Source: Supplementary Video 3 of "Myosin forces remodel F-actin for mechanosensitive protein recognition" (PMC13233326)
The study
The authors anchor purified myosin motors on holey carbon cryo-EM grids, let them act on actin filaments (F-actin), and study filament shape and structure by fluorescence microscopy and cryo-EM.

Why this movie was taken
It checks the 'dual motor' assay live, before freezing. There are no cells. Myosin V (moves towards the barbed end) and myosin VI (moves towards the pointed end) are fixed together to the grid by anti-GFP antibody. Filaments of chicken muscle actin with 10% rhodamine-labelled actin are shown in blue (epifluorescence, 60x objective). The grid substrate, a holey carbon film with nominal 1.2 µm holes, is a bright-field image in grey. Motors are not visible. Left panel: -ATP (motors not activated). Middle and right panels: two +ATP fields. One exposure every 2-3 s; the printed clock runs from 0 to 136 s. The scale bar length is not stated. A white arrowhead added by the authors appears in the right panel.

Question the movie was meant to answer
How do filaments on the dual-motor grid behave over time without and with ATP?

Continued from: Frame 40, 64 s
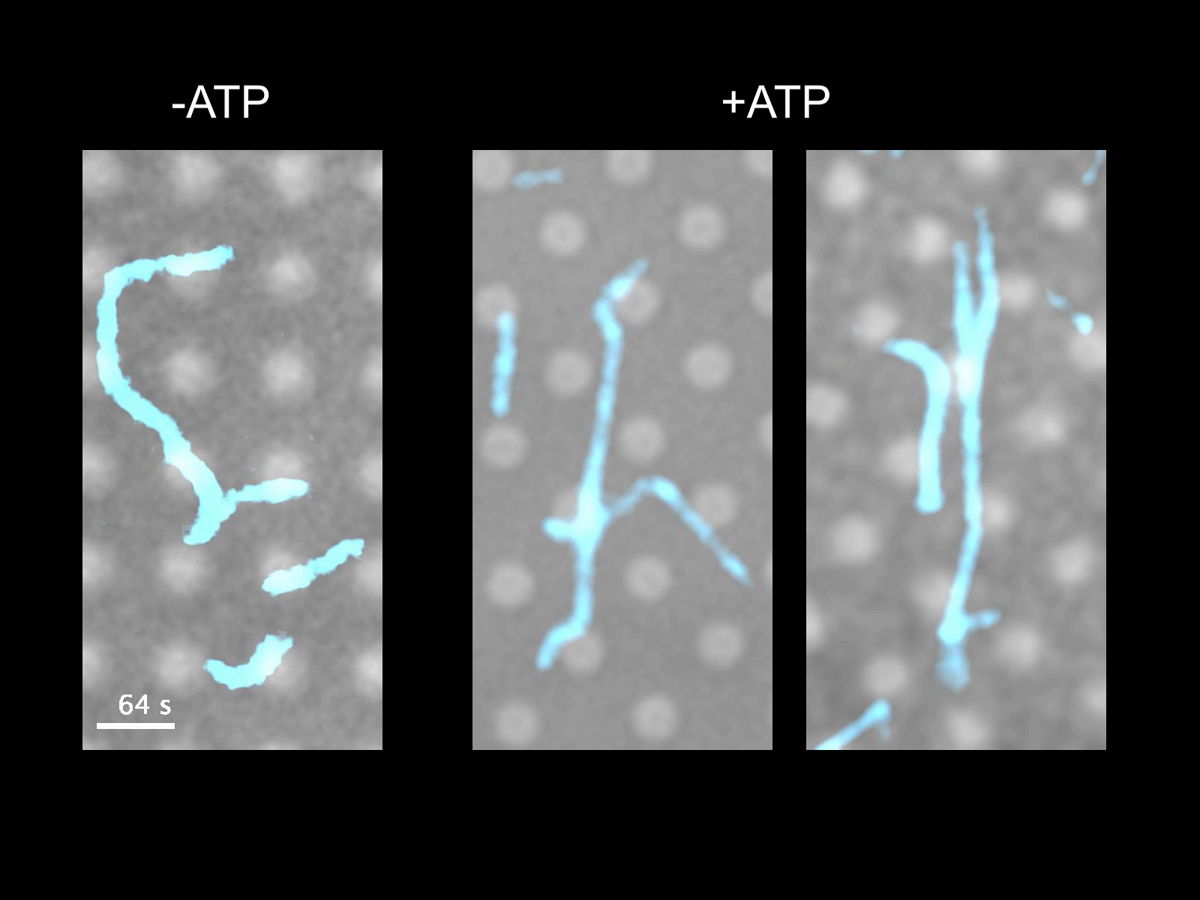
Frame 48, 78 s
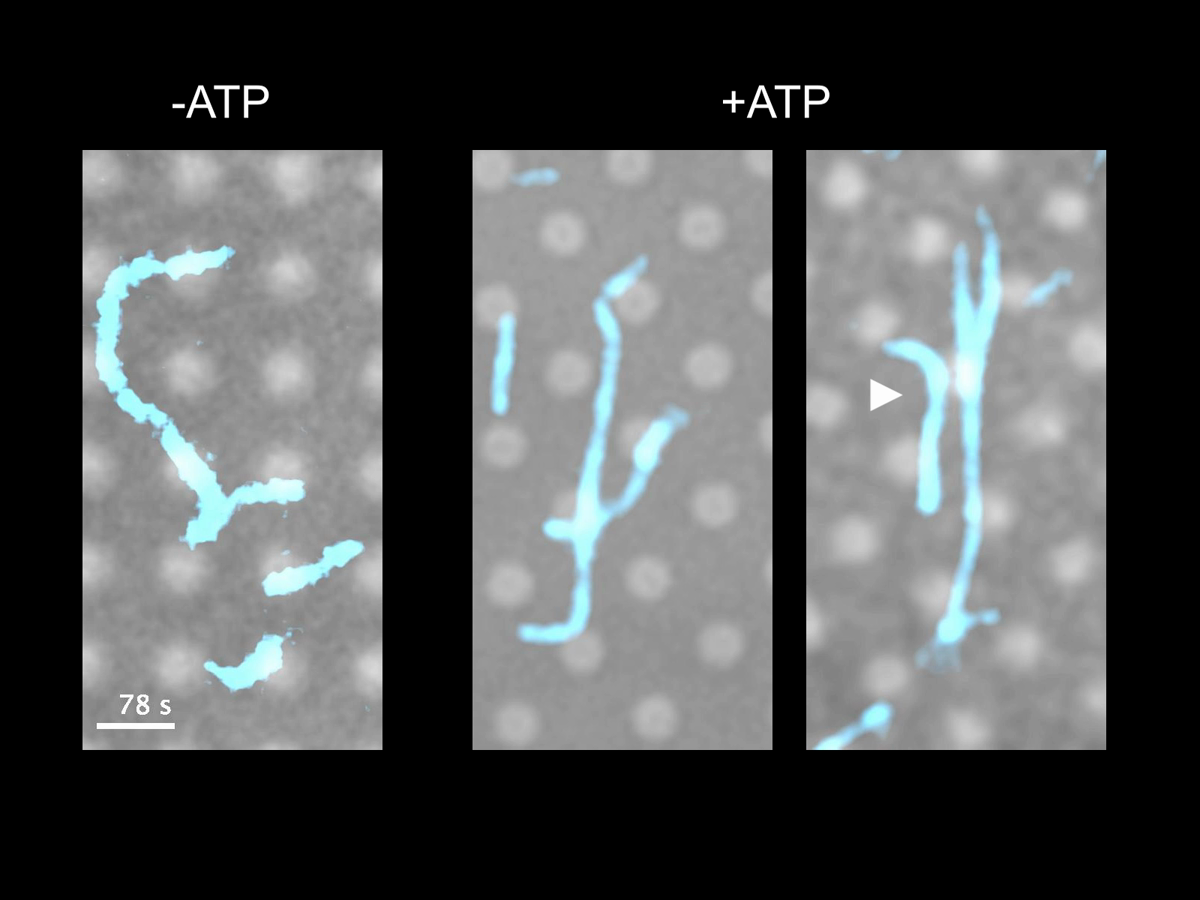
With ATP, actin in the middle field severs or sheds its outer end and then swings free, as expected if motors bend a stiff filament past what it can bear. The curved arm's outer limb kinks sharply near its tip at 66 s. By 70 s the arm has lost about a fifth of its length, roughly one hole's width, with a small piece beside it that is gone by 72 s. Opposing motors probably concentrated bending there until it broke, though an overlapping filament peeling away could look the same. The shortened limb stays hooked until 74 s, then by 76 s has flipped outward into a nearly straight arm, and at 78 s it leans closer to the main strand. Its grips had probably failed, leaving the junction as a hinge. Meanwhile the lower end of the main strand swings into a right-angle bend by 70 s and holds, suggesting recapture.

In the right-hand field, the tail keeps swinging while the arrowed hook and the fork hold. The short filament beside the fork loses its hold at its bright outer end between 76 and 78 s and pivots to a new angle. Without ATP, filaments keep their paths; their ragged edges probably reflect weaker signal.

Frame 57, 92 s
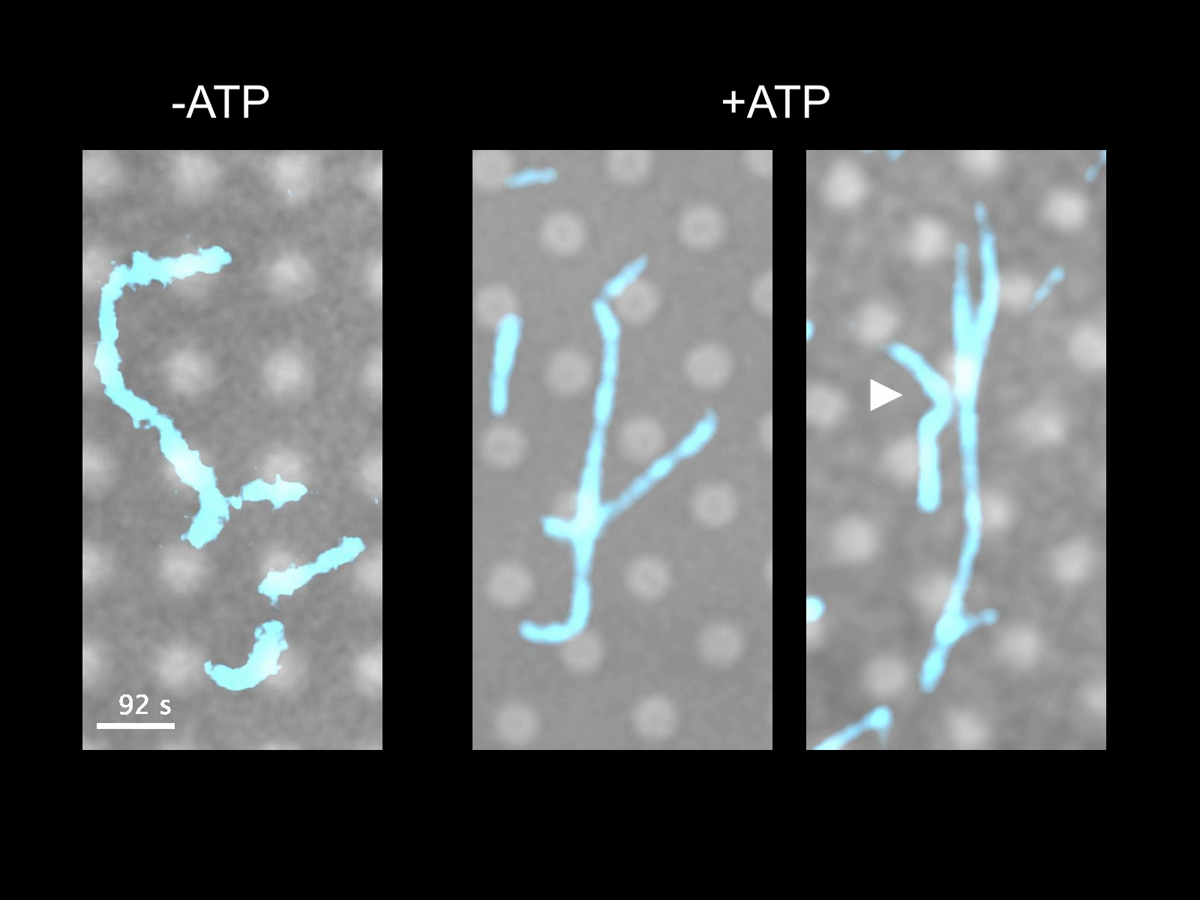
With ATP, actin in the middle field is bent and then released, while the arrowed hook loses a grip, regains it and is left kinked. The middle limb curls back by 80 s, its tip lying beside the main strand, and stays bowed at 84 s. By 86 s it has sprung out into a straight arm that holds to 92 s. Probably motors or a brief contact held the tip until a grip failed and elastic recoil opened the limb; thermal swinging about the junction may have helped. The straight arm is no longer than the shortened limb at 70 s, so the lost end was not merely folded or tilted away.

The hook's lower limb swings away from the long strand at 82 s and further at 84 s, its end moving about half a hole's width. By 86 s that end is back where it was, and the smooth curve has become a sharp kink nearer its middle that persists to 92 s. Probably the lower grip slipped and motors recaptured the end while compressing the stretch between grips, though a shifted anchor could also localise the bend. The tail sharpens into a steady line by 86 s, suggesting recapture.

Without ATP, filaments keep their paths.

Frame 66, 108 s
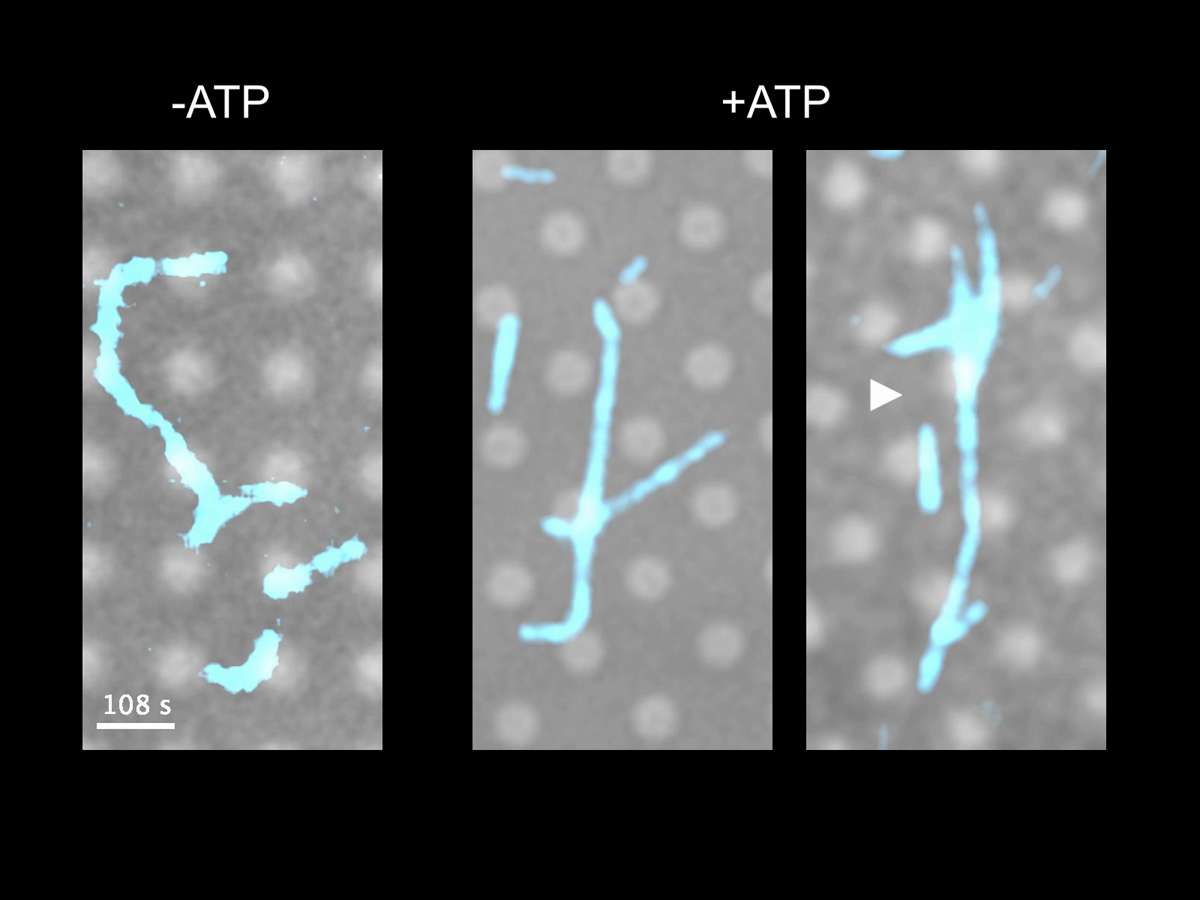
With ATP, actin in the right-hand field gives way at the hook's kink, consistent with motors bending a filament until it severs. The kink I described at 92 s is gone by 96 s, within one sampling step. The lower piece stays where it was, now straight and isolated, so its grips hold. The upper piece straightens and, with its outer tip almost fixed, swings its inner end onto the junction. That end protrudes beyond the main strand by 100 s, then rotates up into the fork by 108 s. Release of stored bending probably drove the first fast swing, and motors or thermal motion the slower pivot. The hook may instead have been two filaments joined end to end or overlapping. In the same step a filament at the field's lower edge, held until 94 s, is lost.

In the middle field, the main strand's upper tip parts from its shaft at the bend. The joint is already thin and dims at 98-100 s; by 102 s the stretch next to it has vanished, leaving only the outermost fragment in place. This may be a second severing, with a piece lost, or slippage at an overlap.

Without ATP, filaments keep their paths; their small gaps come and go.

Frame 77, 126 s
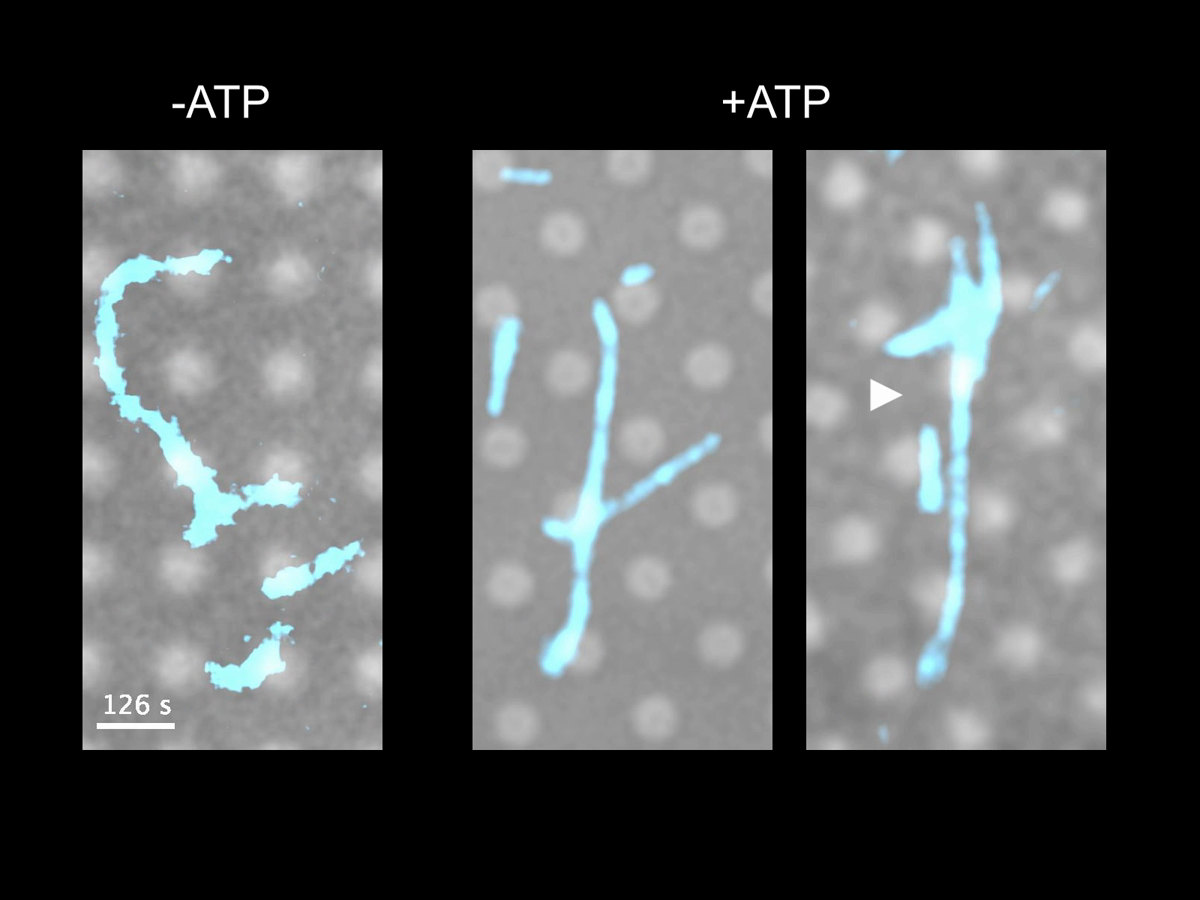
With ATP, grips that kept the actin bent now fail, and filaments straighten. In the middle field, the main strand's lower end keeps its right-angle bend until 116 s, then by 118 s has swung into line with the shaft and stays there. A motor near the tip probably let go after holding for over 40 s, and stored bending opened the strand; motors recapturing the end could have helped. The separated upper fragment turns between 114 and 116 s but remains, so at least one grip still holds it.

In the right-hand field, a short filament crossing the tail pivots alongside it by 110 s and is gone by 112 s, probably detached; a compact blob nearby at 116 s may be it or another drifting filament. The long strand loses its sideways bow almost entirely between 120 and 122 s, its lower end barely shifting, as if a lateral grip released or motors drew in slack. The severed lower piece stays held.

Without ATP, filaments keep their paths.

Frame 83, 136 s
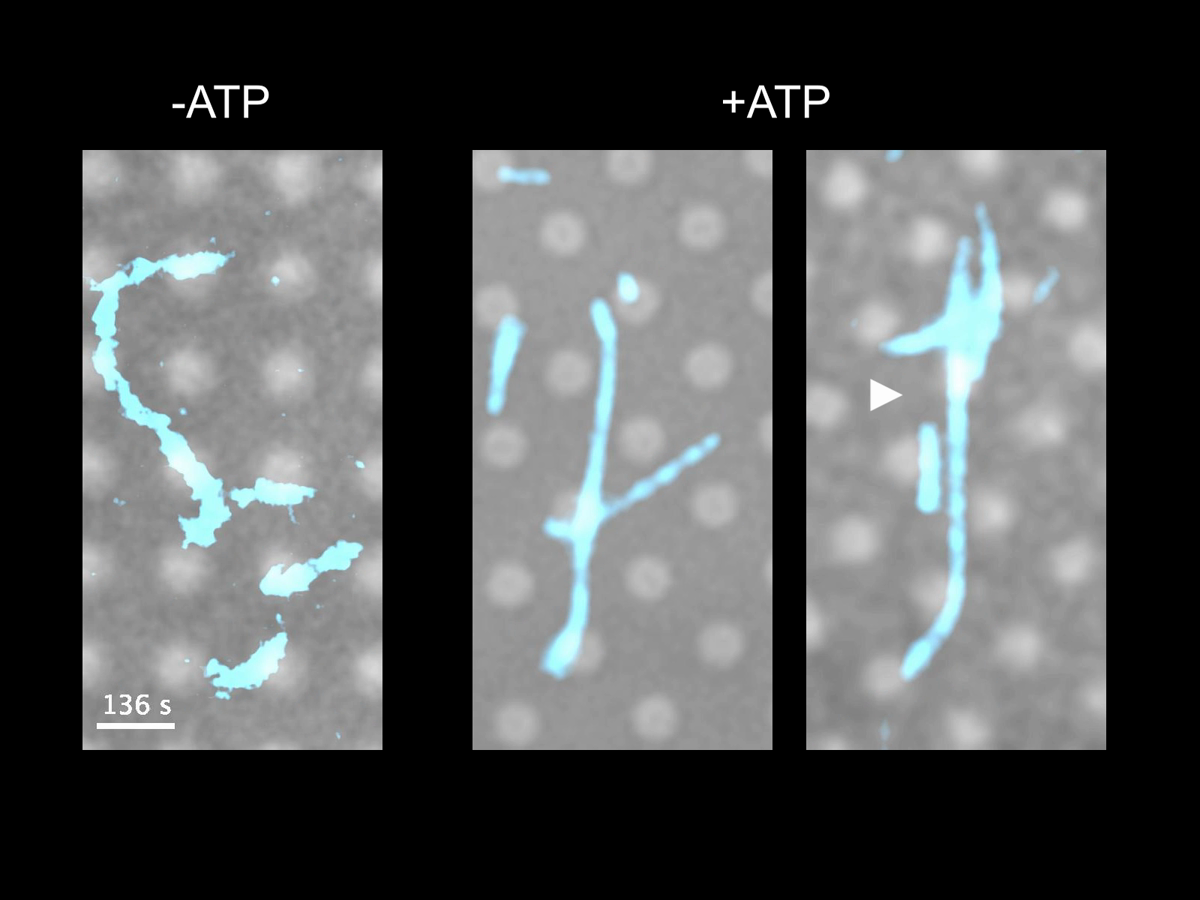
With ATP, the actin keeps moving to the end, but only where it is loosely held. In the right-hand field, the long strand's tail sharpens by 130 s, then mostly between 134 and 136 s swings aside into a clear bend, while the shaft above stays straight. Motors gripping the tip probably pulled it against an anchor near the bend, though thermal swinging of a free end, as earlier in this tail, would look the same. The severed lower piece and the fork stay nearly in place.

In the middle field, the detached upper fragment pivots from lying crosswise to nearly upright, mainly between 128 and 132 s, then stays upright. It shifts little, suggesting attachment at one or a few motors, with either Brownian rotation or motor torque turning it. The rest holds.

Without ATP, gaps open and close but filaments keep their paths throughout, consistent with rigor anchoring. This contrast links the large rearrangements to ATP, though not to either motor alone.

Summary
Myosin V and myosin VI, fixed to the carbon, drive actin in opposite directions. A filament held by both can be stretched, compressed or bent between grips. Without ATP, actin kept its paths from 0 to 136 s, as rigor anchoring predicts.

With ATP, the actin was rearranged in jumps between quiet periods. In the right-hand field, a sharply bent arm parted at its bend at 8-10 s; its outer piece shrank to a spot and was gone by 50 s, while the rest formed a hook. Strands separated and swung by 6-14 s, closed together by 20-28 s and forked again by 46 s. The hook stayed nearly still until 80 s, let its lower limb swing out at 82-84 s, was kinked by 86 s and was in two pieces by 96 s; the upper piece pivoted into the fork by 108 s while the lower piece stayed held. In the middle field, a curved limb straightened between 54 and 56 s, lost about a fifth of the arm's length at 66-70 s, flipped outward by 76 s, and was straight again at 86 s after curling back, still short. The upper tip parted at a bend by 102 s, and the lower end straightened by 118 s. Opposing motor forces, elastic recoil and thermal motion probably all contributed.

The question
Without ATP, filaments keep their shape and position; only edges and gaps in the signal fluctuate (compare 0, 46, 92 and 136 s). With ATP, filaments swing, bend, kink, straighten, detach and apparently break while parts stay anchored. The arrowed filament shows this best: curved at 46 s, kinked at 92 s, in two pieces by 96 s and still so at 136 s. The movie answers the behavioural question clearly for these three fields, but the mechanism only partly. Motors and filament polarity are invisible, overlaps can mimic breaks, and only one undriven field is shown. Single-motor fields are in companion videos: unanchored filaments move over either motor, and the authors mark mechanical severing of seed-anchored filaments with one motor type, so severing does not require opposing motors.

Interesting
1. Actin separates where it was already bent: at the first arm's sharp bend (8-10 s), at the hook's kink (94-96 s) and at the middle field's upper bend (100-102 s). Actin is reported to break once bent to a radius below about 0.18 µm (PMC3545444), too tight to resolve here, so a kink could reach it. Yet in the companion video a filament on myosin VI breaks along a straight stretch, so tension may suffice. Moderately sure; light damage or a pre-existing joint could contribute. Test with sparse two-colour labelling and lower light doses.

2. Grips can outlast the motion around them. The middle field's lower end held a right angle from 70 to 116 s, and no large filament glided steadily away, whereas unanchored filaments on myosin V alone almost all change place within 10 s, and those on myosin VI more slowly. Opposing motors may stall each other, or some heads may be inactive and act as anchors; the filaments here are also longer. Fairly sure of the holding, unsure of the cause. Test by labelling motors and varying their ratio and the ATP concentration.

3. Strands bundle and part reversibly (20-46 s), although no crosslinker is listed. Motors may bridge or herd neighbouring filaments, or strands may merely overlap by chance. Low confidence. Test with differently coloured, polarity-marked filaments at lower motor density.

